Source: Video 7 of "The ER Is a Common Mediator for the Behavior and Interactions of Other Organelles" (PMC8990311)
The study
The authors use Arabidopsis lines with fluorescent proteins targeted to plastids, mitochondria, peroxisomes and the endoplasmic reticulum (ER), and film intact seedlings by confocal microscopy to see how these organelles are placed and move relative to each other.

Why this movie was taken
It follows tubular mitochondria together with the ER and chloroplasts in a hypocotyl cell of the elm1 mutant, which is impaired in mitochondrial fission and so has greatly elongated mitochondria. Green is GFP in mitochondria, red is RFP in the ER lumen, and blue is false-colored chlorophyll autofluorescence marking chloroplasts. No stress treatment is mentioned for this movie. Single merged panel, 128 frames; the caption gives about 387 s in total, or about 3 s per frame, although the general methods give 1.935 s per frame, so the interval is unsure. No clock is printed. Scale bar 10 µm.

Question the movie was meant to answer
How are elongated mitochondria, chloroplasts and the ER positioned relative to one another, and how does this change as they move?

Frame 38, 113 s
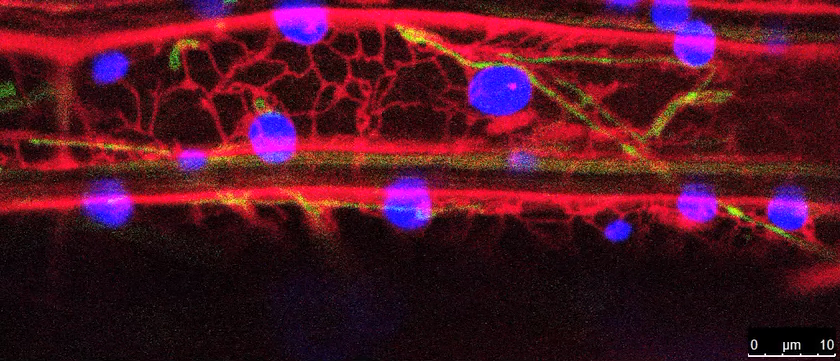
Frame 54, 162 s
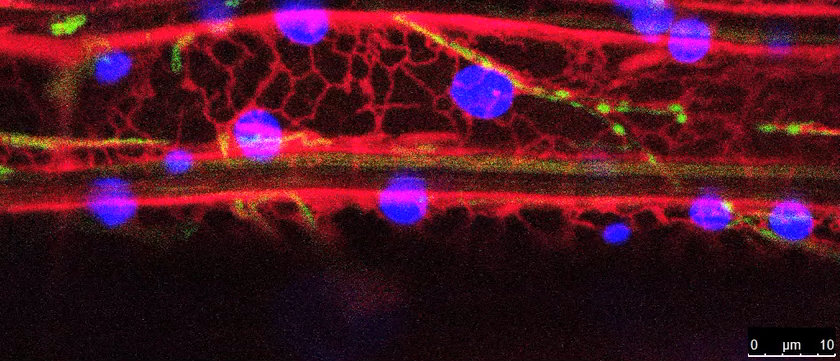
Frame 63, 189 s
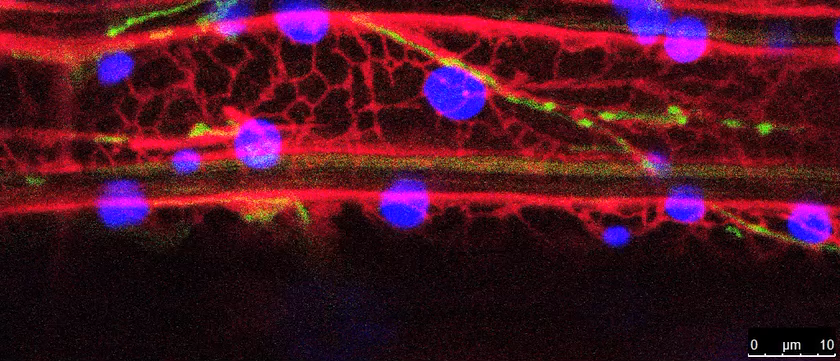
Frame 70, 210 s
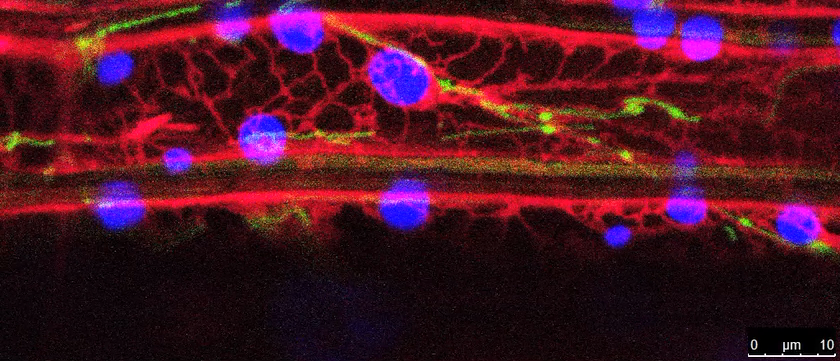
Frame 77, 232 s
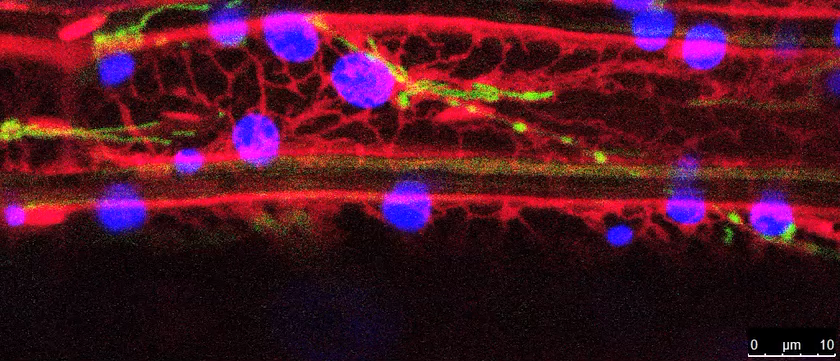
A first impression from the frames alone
A long mitochondrion beads abruptly, stays beaded for minutes, then smooths when its rear end is released. Seen in the frames: an even tubule becomes a row of regularly spaced matrix-rich beads at about 85-88 s. Beads with faint links then persist through much of the movie. At 289-296 s the rear end recoils and the thread shortens and evens out. Established: mitochondria can pearl reversibly, and elm1 tubules have been reported to bead. Inference: smoothing on recoil suggests that axial tension keeps the beads apart, so beading is a mechanical state of one continuous matrix and not a stalled division. A calcium or light-stress trigger, or stretching through the ER mesh, could also start it.

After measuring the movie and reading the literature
Beaded plant mitochondrion smooths when its end recoils
In one plant cell that can barely divide its mitochondria, one very long mitochondrion turned within seconds into a string of beads, and it smoothed out again within a few frames after its trailing end sprang back, an event seen once.

Force, calcium and matrix continuity were not tested in this movie and cannot be; the release happened once, in one mitochondrion. Within that limit the event is real.

Mitochondria in the elm1 mutant divide poorly and become very long. One stretches from a chloroplast to the strip between two regions of the hypocotyl image. It is wavy at first and straight by frames 26-29, with fairly even brightness. Within a frame or two it becomes a row of beads: variation along the upper part goes from about 0.3 to 0.7, and the in-line part beyond the strip changes a frame earlier without a clear change in mean signal. The first reader needs one correction: beading is not steady. By eye the thread is curved and mostly smooth around frames 42-52, then beads again. In frames 86-96 most beads sit about 5 µm apart and travel together.

Between frames 96 and 97 the rear end jumps about 6.6 µm. Front beads move least and rear beads most, so the thread shortens along its length by about 17%. Beads are still visible in that frame. Over the next two they fade, the dim links fill in, and summed signal is kept to within about 15%. That order favours shortening as the cause of smoothing and suggests one continuous matrix; both are inferences.

Of three beaded threads followed, two support a pull: this one and one beading as it is drawn out early on. The third stays beaded with an apparently free end, against it. Straightness alone also fails as a predictor: similar path/chord values go with smooth frames 20-24 and beaded frames 34-38, and the thread was straight for several frames before beading without measurable lengthening. A neighbouring tubule looks smooth, but its measurement was clean in only two of five frames. Local calcium, or the ER pulling on the thread, therefore remains possible; ER did not mark the necks, in a weak test. Three other movies showed no repeat and no comparable thread.

The source prints the beaded thread in Figure 4F panel 5 without comment. The same laboratory had reported beads-on-a-string in elm1, blamed ER-driven stretching, and noted snap-back after fission. Reversible tension-type pearling is described in a recent review. What is left as new is one measured reversal on recoil of an unbroken plant mitochondrion, worth a cutting or photoactivation test.

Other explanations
1. ER mesh stretching or squeezing (the same laboratory's published view), about 25% as a separate cause. For: ER runs along the thread and moves with it. Against: in 11 frames green-red correlation along the thread was -0.18 to 0.62, with no significant negative value; 3 of 11 (f31, f34, f35) exceeded the shift-null range on the positive side, the opposite of ER bands at necks. Weak test: limited resolution, possible bleed-through, no positive control. ER may also be what applies the tension.

2. Local calcium, osmotic or light-driven pearling, about 12%. For: onset within 1-2 frames without lengthening, and a free-ended beaded thread; known from calcium and phototoxicity in animal cells. Against: a neighbour under the same scan looks smooth (measured clean in 2 of 5 frames), and loss follows recoil within 2-3 frames. A local transient is untested.

3. Stalled division, under 5% for the visible necks: signal flows back through them after f96 and no neck in the tracked part breaks. A separation inside the wall strip that freed the rear end cannot be excluded.

4. Imaging artefact, under 3%: steady channel means, no frozen frames, almost no saturated pixels, beads tracked individually. The f29 dip and the dimming over f27-29 allow a minor focus change at onset only.

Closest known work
PMC4585081 (Jaipargas et al. 2015, opened), the nearest: same laboratory, source of the elm1-RER line. Reports sporadic beads-on-a-string in elongated mitochondria, persisting in nmt1-2/elm1 and adl2a; says ER rearrangement stretches enmeshed mitochondria and 'creates dilations' and narrow regions; reports a 'snap-back' of segments after fission. Same: mutant, beads, stretching, recoil. What is left as new: one measured case in which an unbroken beaded thread shortens and then smooths on recoil, and an abrupt onset following straightening; neither was in the passages read. Its movies were not opened.

PMC13627768 (2026 review, opened in passages): rapid reversible pearling as a tension-type instability, with calcium-independent mechanical triggers; cites Sturm et al. 2025 and Landoni et al. 2026, not found in the collection. Same: state, mechanism class, reversibility. Differs: about 1 µm wavelength versus about 5 µm here; no plant example in the passages read.

PMC11853634 (abstract only): pearl-necklace mitochondria when fission is restricted, attributed to phototoxicity in fibroblasts.

PMC2483378 (Arimura et al. 2008, elm1): not available.

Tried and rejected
Saturation, bleaching, frozen frames and a channel-wide change at onset do not explain it. ER bands at necks: no negative correlation, weak test. Straightness as sole predictor of beading: rejected, since similar path/chord goes with both states. Repeats in Videos 4, 5, 8: none, but no equivalent taut threads. Automatic bead linking failed for some beads before f86 and at f97; f97 positions come from a separate peak list matched in order. Path/chord before about f8 is unreliable because the hand-set start lay off the thread. A single event spreading across the wall strip was dropped: the two segments line up and bead within 1-2 frames, but continuity is not visible.

